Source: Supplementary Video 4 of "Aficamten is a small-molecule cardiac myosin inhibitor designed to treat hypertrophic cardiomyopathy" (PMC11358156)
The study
The authors study how aficamten, a compound directed at cardiac myosin and developed with hypertrophic cardiomyopathy in mind, acts on purified cardiac proteins, muscle fibres, heart cells and animals.

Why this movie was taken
It is one of four in vitro motility assays (2% DMSO control, then 1, 10 and 100 µM aficamten); this is the 100 µM one, also in 2% DMSO. There are no cells. A coverslip is coated with unlabelled bovine cardiac heavy meromyosin (HMM, a two-headed myosin fragment). Actin filaments stabilised with phalloidin-Atto488 (bright lines) are added with 2 mM ATP, an ATP-regenerating mix and 0.3% methylcellulose. The source of the actin is not stated for this assay. Single panel, greyscale, TIRF microscopy with a 100x objective; 1 s between frames, printed clock 0 to 60 s. Scale bar 10 µm.

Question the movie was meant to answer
With 100 µM aficamten present, do actin filaments attach to the cardiac myosin surface, and do they move along it, and if so how fast?

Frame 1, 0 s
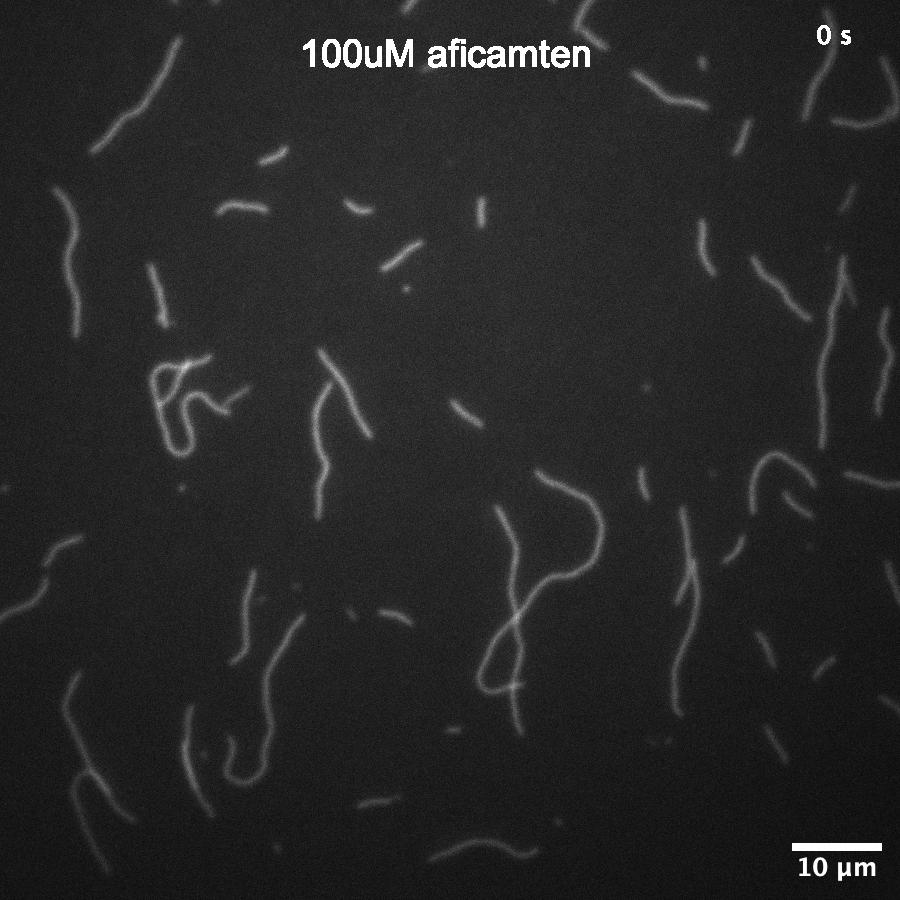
Cardiac myosin heads are the motors here, fixed to glass as unlabelled, two-headed HMM, and only their actin tracks, labelled through phalloidin-Atto488, are visible. Normally each head binds ATP and lets go of actin, hydrolyses the ATP, rebinds, and swings its lever arm as phosphate leaves. Many heads doing this out of step make a filament glide along its own axis, barbed end trailing. Other work describes aficamten as an allosteric inhibitor that slows phosphate release and holds heads in a weakly actin-binding state. At 100 µM, then, the test is whether enough heads still enter the force-producing state to hold and propel actin, with 2 mM ATP and its regenerating system keeping fuel from being the limit.

At 0 s, intact filaments, from about 2 to more than 30 µm long, already lie within the thin TIRF layer, sharp along most of their length. They are near the surface, but methylcellulose also crowds actin downward, so this alone does not prove myosin binding. Several filaments hold hairpins or loops only a few micrometres across, tight for stiff phalloidin-actin, so some are probably pinned at several points, whether by HMM or by nonspecific contacts. One frame cannot show whether any of them is gliding.

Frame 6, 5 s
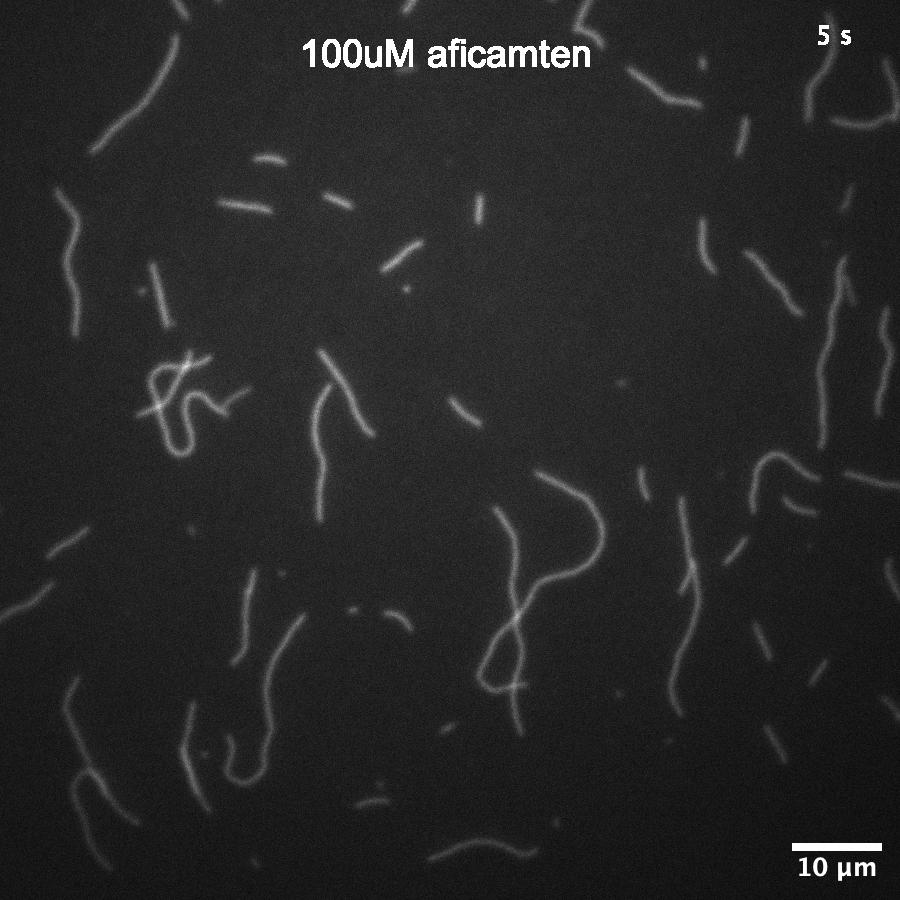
At 100 µM aficamten, the myosin surface holds most actin filaments but drives little net transport. Most long filaments keep their ends and bends to within about 1 µm over 5 s; in other work, uninhibited cardiac HMM moves actin several times that far. Persistent hairpins strengthen the case for anchoring, whether by HMM or by nonspecific contacts.

Some actin remains mobile. One short filament straightens and shifts about 2 µm, mostly between 1 and 3 s, then nearly stalls; its neighbour pivots almost in place. In the tangle, a thin limb extends about 2.5 µm beyond the left side while its upper end also lengthens slightly, so a curled segment, possibly a separate filament, is probably straightening rather than gliding.

A few filaments shift about 1 µm along their axes. This could be residual myosin-driven sliding or thermal motion channelled lengthwise by methylcellulose. Too few strokes, with drug-inhibited heads, would fit, but sustained direction is not yet established.

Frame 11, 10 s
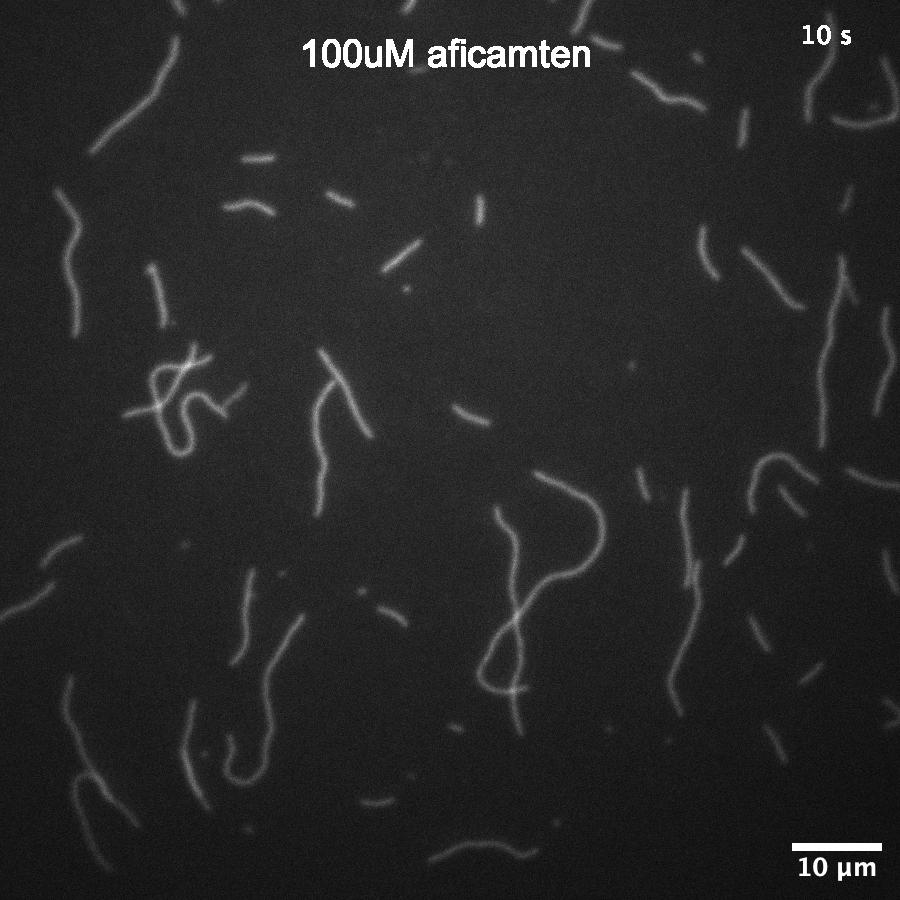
Actin still stays attached without steady transport, and the long filaments show it most clearly: the large crossed loop and the hairpin below it keep their shape. A gliding filament would advance along its own path and carry its bends forward or unfold them.

The movement that remains mostly fits slack and thermal fluctuation on sparse contacts. In the inverted-Y pair, one free end hooks over and straightens again, while some short filaments pivot, bend or drift sideways. A few slip 1 to 1.5 µm lengthwise within 3 to 4 s, about 0.4 µm/s, and then stop or back up slightly. Rare strokes by uninhibited heads could add to this, but slips this short cannot be told from diffusion. The tangle's thin limb and upper end both extend again, favouring straightening or settling of an out-of-plane segment over gliding.

Near the upper edge, a sharply kinked filament separates at its bend between 7 and 8 s, and a gap of about 2 µm opens beside the outer piece. Probably it broke under strain or photodamage, though two abutting filaments could have parted.

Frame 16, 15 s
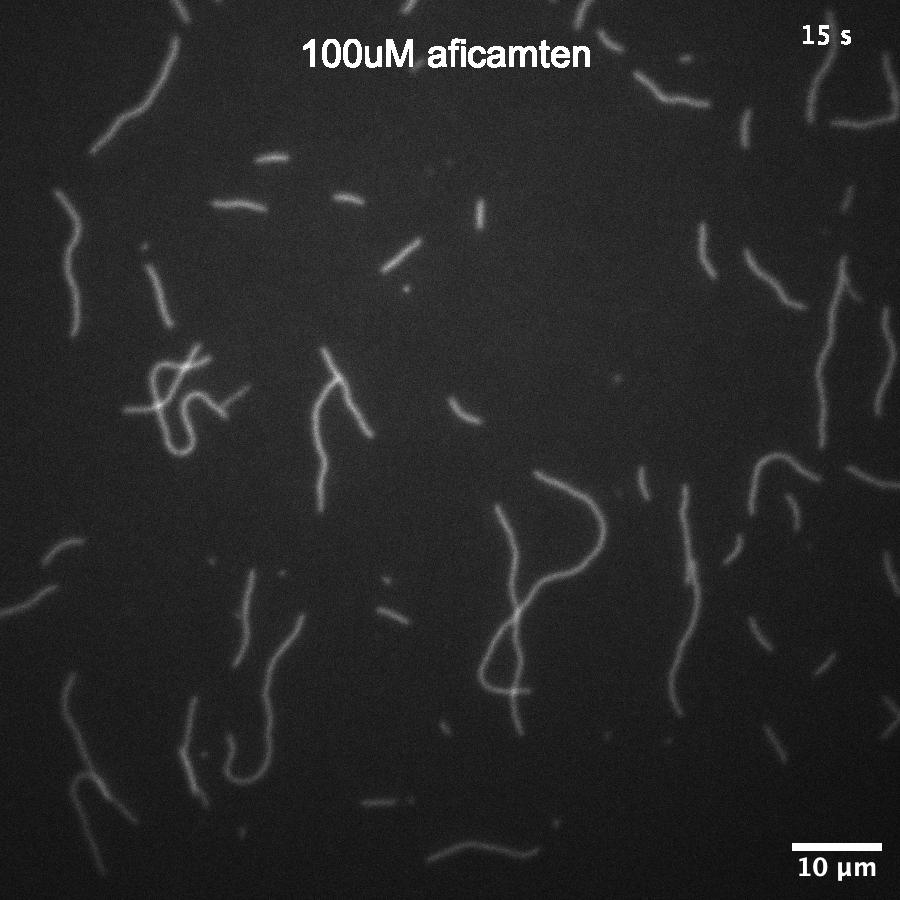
Drug-inhibited myosin still produces no sustained gliding. The long filaments keep their loops and hairpins, and the tangle's thin limb has stopped lengthening, as expected if a slack segment settled rather than glided.

Some short filaments are less constrained, probably because each meets few contacts. One about 3.5 µm long barely moves until 13 s, then slides most of its 1.5 µm by 15 s, while its longer neighbour creeps about 1 µm the opposite way. Another at the lower right moves nearly 2 µm along its axis. A third, inside the short hairpin near the right edge, slips over 1 µm toward the bend by 12 s, then retreats more than 2 µm by 15 s while turning about 25°. Such a quick return suits a filament drifting between brief contacts better than one pushed by motors.

Opposite motion in neighbours argues against flow or stage drift. It does not prove stroking: opposite actin polarities could cause it, but so could one-dimensional diffusion under methylcellulose, which can carry actin this short about a micrometre in seconds. What stays rare is persistent travel, the sign of many heads pulling together.

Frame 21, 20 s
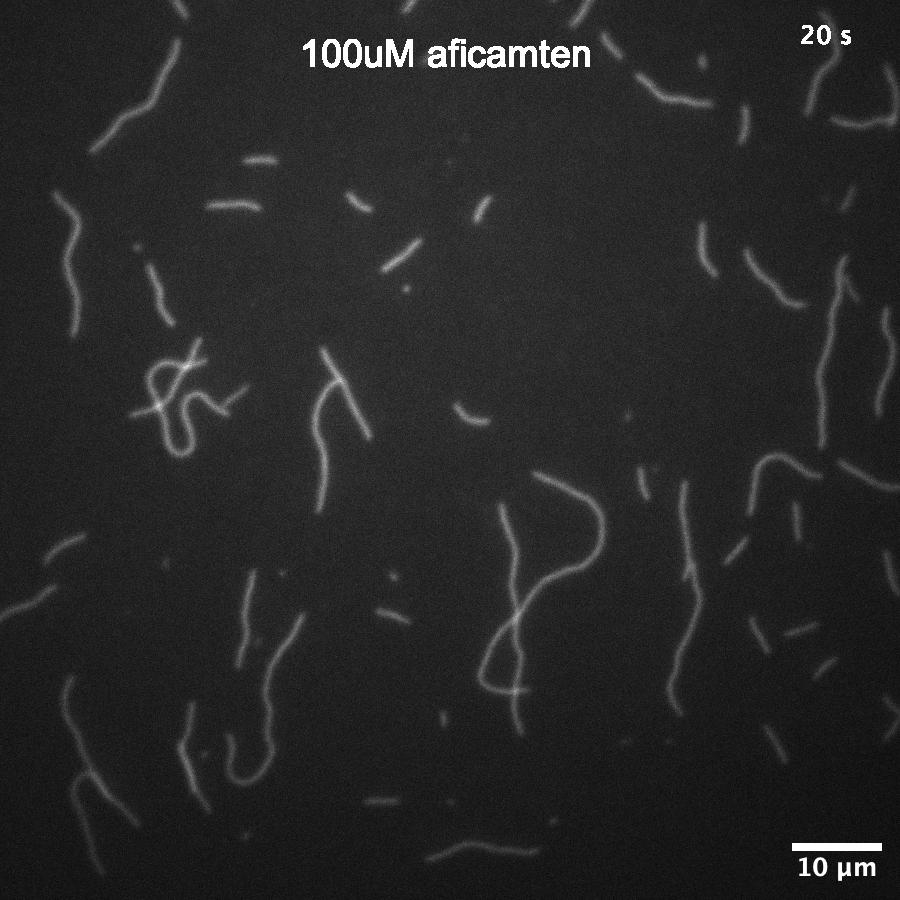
Actin still jitters on the inhibited myosin surface without travelling, and reversals now point more clearly to diffusion. Polarity fixes the direction in which myosin can drive a filament, so backtracking is hard to explain by stroking. The 3.5 µm filament, which had slid toward one side by 15 s, returns more than 1 µm, mainly between 16 and 17 s, and then nearly stalls. Its longer neighbour creeps about 0.5 µm further in its earlier direction.

The tangle's thin limb retracts a little under 1 µm while its upper end extends about 1 µm, and the distance between the two tips stays near 11 µm. They are therefore probably the two ends of one filament lying across the loop, which slips lengthwise as a unit while the loop beneath it stays held.

Other short filaments pivot or bend, as expected with few, changing contacts. One about 3.5 µm long comes into view near the lower right, only partly at 17 s and fully by 18 s, and remains. Actin can therefore still arrive from solution, though methylcellulose crowding, HMM binding or both could retain it.

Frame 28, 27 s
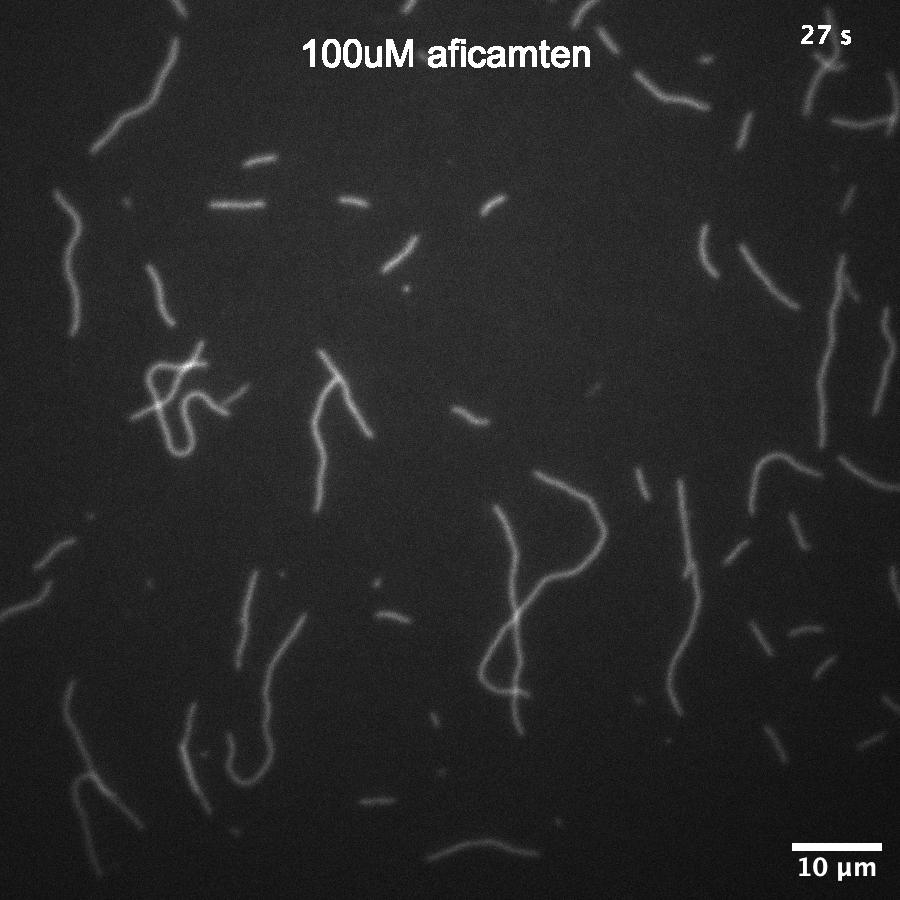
The myosin surface still produces no sustained transport of actin, and the shape changes suggest that active heads are not simply pulling against anchors. Strong motors stalled by pinning should keep buckling or breaking filaments, but here the long filaments keep their routes. In the one near the bottom, the kinked middle relaxes into a smooth arc while both ends stay nearly in place, as thermal bending between a few holding points would do. A weak push by rare strokes remains possible.

The shortest filaments probably have only one or two contacts. One, about 3 µm long, swings roughly 30° between 21 and 22 s and then holds its new angle, so a contact probably let go and another formed. At the left, another slips about 1 µm lengthwise by 24 s, then bends with little further advance. The longer neighbour of the 3.5 µm filament straightens and creeps about 0.5 µm. The tangle's limbs show no clear net change.

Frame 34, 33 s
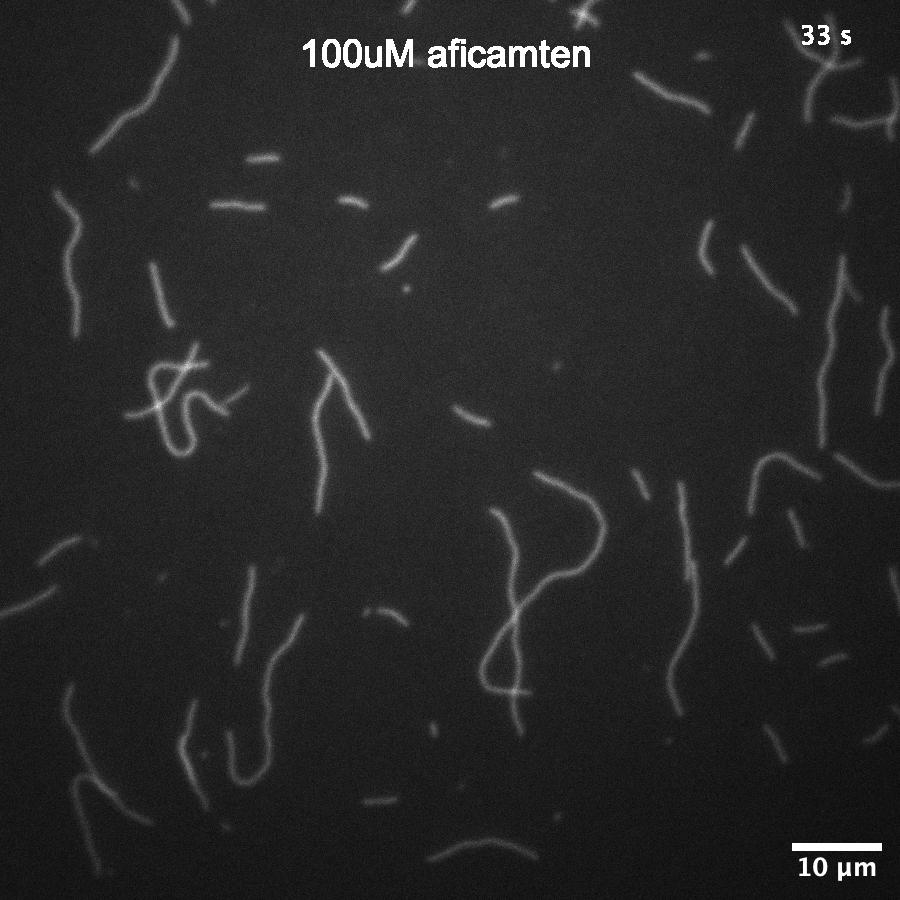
After 33 s, the aficamten-inhibited myosin surface still holds the long actin filaments without carrying them forward. The crossed loop and hairpin keep their routes, while kinks in less constrained filaments smooth out, as thermal bending between contacts would allow.

The filament across the tangle slips back: by about 31 s its upper end has drawn in and its left end has lengthened, each by up to about 1 µm, the reverse of the earlier shift. Back-and-forth sliding favours diffusion over one-way stroking.

Short filaments remain the mobile class. One about 3 µm long straightens and creeps roughly 1 µm, about 0.2 µm/s, and another at the lower right swings about 30°, probably around a remaining contact. The fastest is the piece that parted from the kinked filament at the upper edge. It slides roughly lengthwise back to its former partner, covering about 4 µm by 31 s with one step near 1.6 µm in a second, and then lies across it and stalls. That speed is in the range of freely gliding cardiac HMM in other work (about 1.5 µm/s; PMC12597268), so a few strokes are possible. The piece had earlier shifted away from this partner, however, so release, diffusion and recapture explain the run at least as well.

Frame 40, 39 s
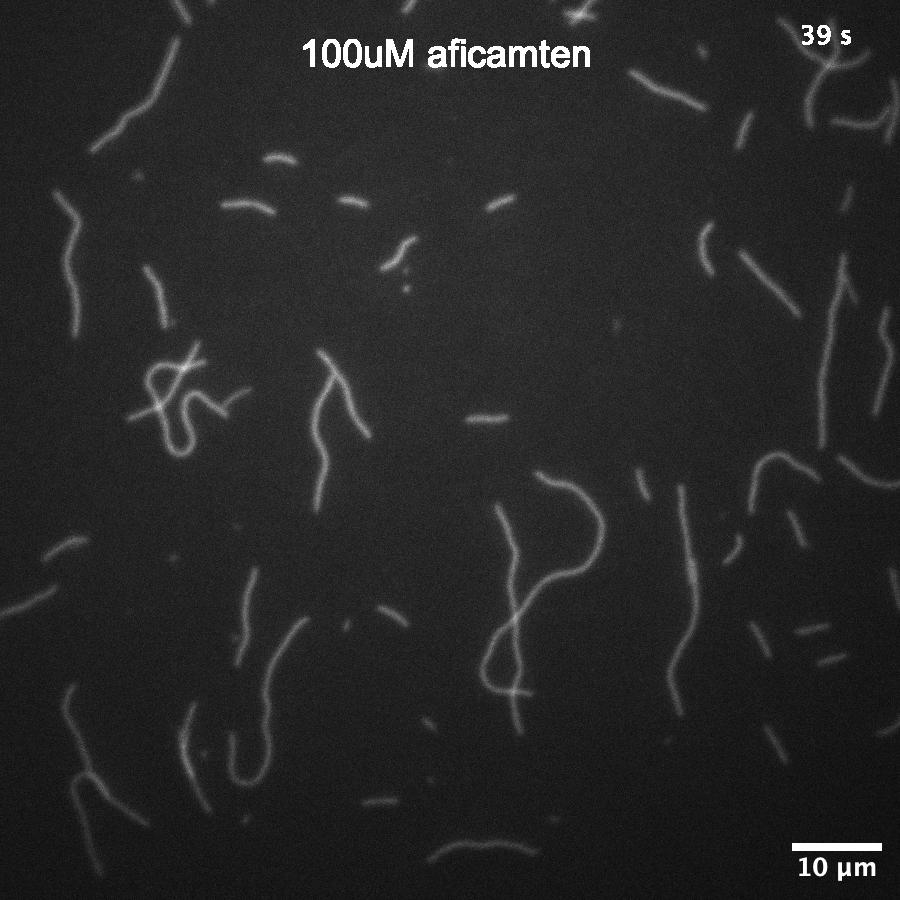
Aficamten-inhibited myosin still gives actin no sustained drive, but short filaments slip in brief bursts. The 3.5 µm filament is nearly still until 36 s, then moves almost 2 µm along its axis by 39 s, about half of that in the last second. Its longer neighbour, static until 37 s, slides about 1 µm the same way, mostly in that last second. A nearby short filament stays put, which argues against stage drift, though local flow could still move loosely held actin. Bursts near 1 µm/s approach the speed of uninhibited cardiac HMM in other work, so a few strokes are possible, but one second cannot distinguish them from release and diffusion.

An isolated filament, about 4.5 µm long, makes the largest move of the group: after a little back-and-forth it slides about 2 µm between 36 and 39 s, the same way as the other two, and swings about 25°, again suggesting loose contacts. The filament near the bottom that had relaxed into an arc becomes wavy again with its ends held, supporting reversible thermal bending. The tangle and crossed loop keep their routes.

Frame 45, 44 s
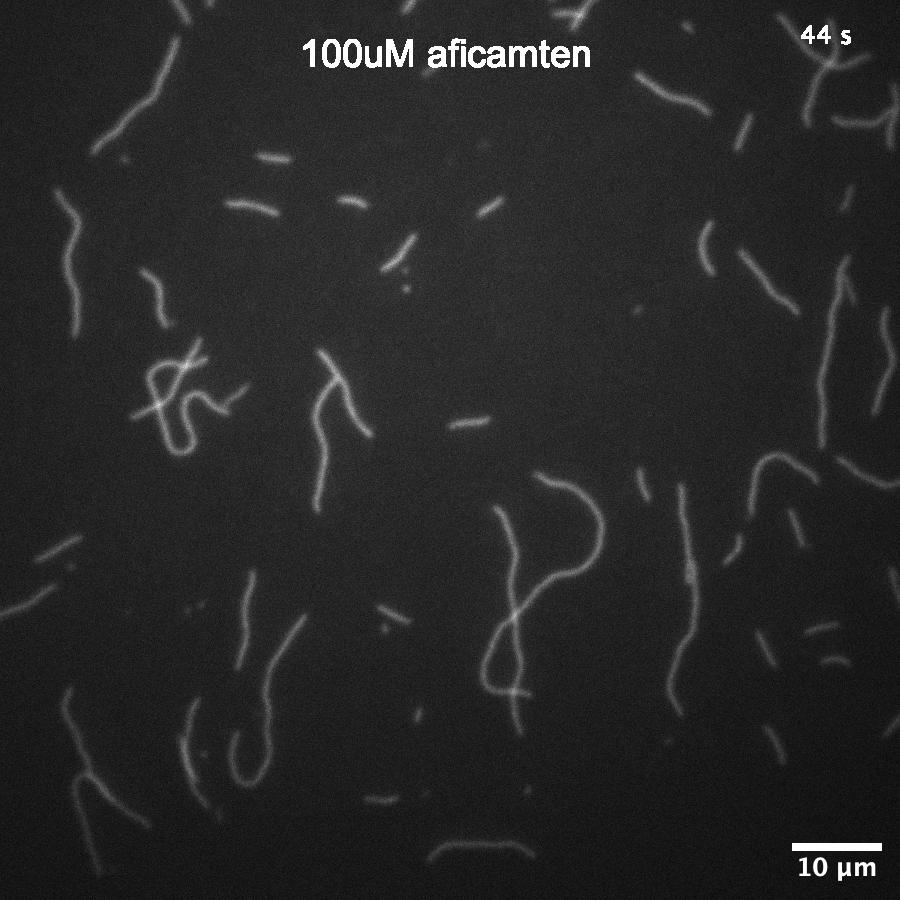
Aficamten-inhibited myosin still does not transport the actin population, and the clearest run in this interval is a return. The isolated filament, about 4.5 µm long, slides back nearly 2 µm along its axis over 5 s, a mean near 0.4 µm/s with the largest step in the last second. Taken alone, five frames without a reversal might suggest a few active heads. But the same filament had slid about 2 µm the opposite way just before, between 36 and 39 s, and myosin can push a given filament in only one direction. Diffusion between loose contacts therefore fits better.

Other short filaments slip up to about 1 µm in differing directions while some stay put, so uniform flow or stage drift does not explain them. The filament that arrived at 18 s is among them, creeping about 1 µm lengthwise. The 3.5 µm filament and its longer neighbour, which had slid together, now shift slightly in opposite directions with small reversals. At the upper edge, the loose piece pushes about 2 µm further across its partner by 41 s. Near the tangle, a filament bows into an S around a nearly fixed lower end, while the crossed loop and hairpin remain held.

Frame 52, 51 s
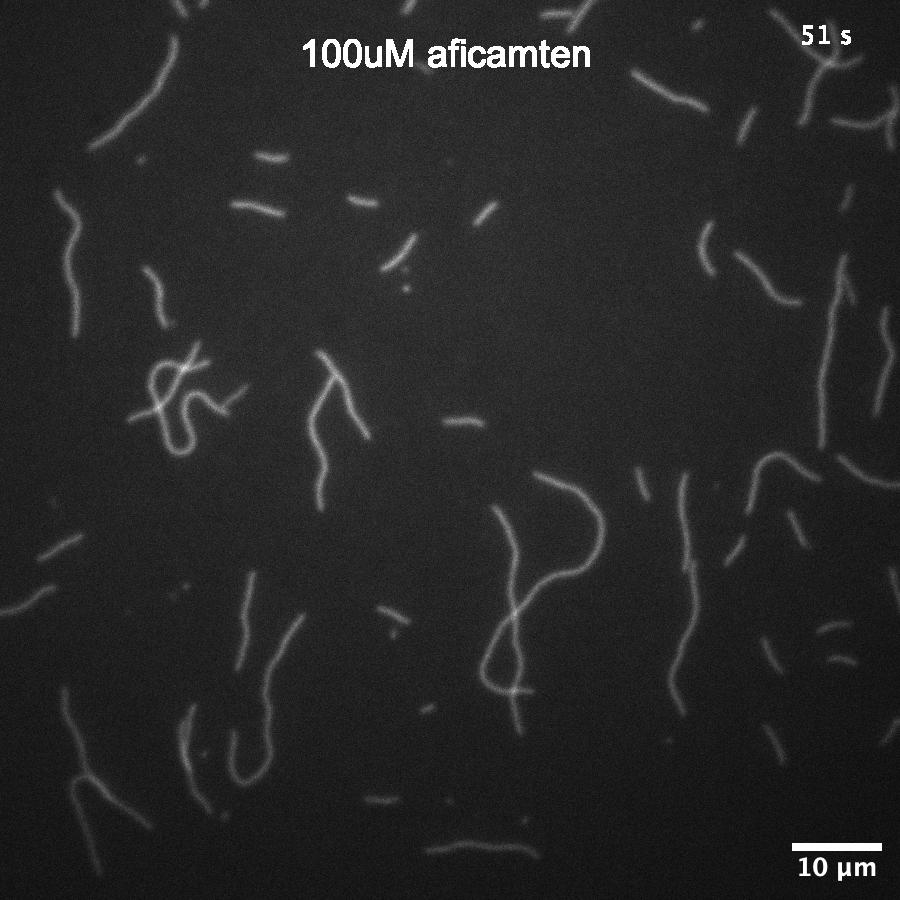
Aficamten-inhibited myosin still shows no steady drive of the population, and the isolated 4.5 µm filament keeps behaving diffusively. It barely shifts until 46 s, moves nearly 1 µm one way by 48 s, then returns about 1.5 µm by 51 s while pivoting. Repeated reversals like these are not what a polar motor gives.

The 3.5 µm filament likewise slips about 1 µm and mostly returns, its longer neighbour creeps less than 1 µm the other way, and a third nearby filament jitters back and forth. The filament that arrived at 18 s differs a little: it moves about another 1 µm in the direction it took between 39 and 44 s, so it now deserves watching for slow drive.

Length does not fully prevent slippage: a filament about 10 µm long, overlapping another end to end, slides just over 1 µm along its axis, away from its partner. Slow residual drive could do this, but so could relaxation of slack or diffusion between contacts. The bottom filament flattens with its ends nearly fixed, and the crossed loop and hairpin hold, so the surface still retains actin without transporting it.

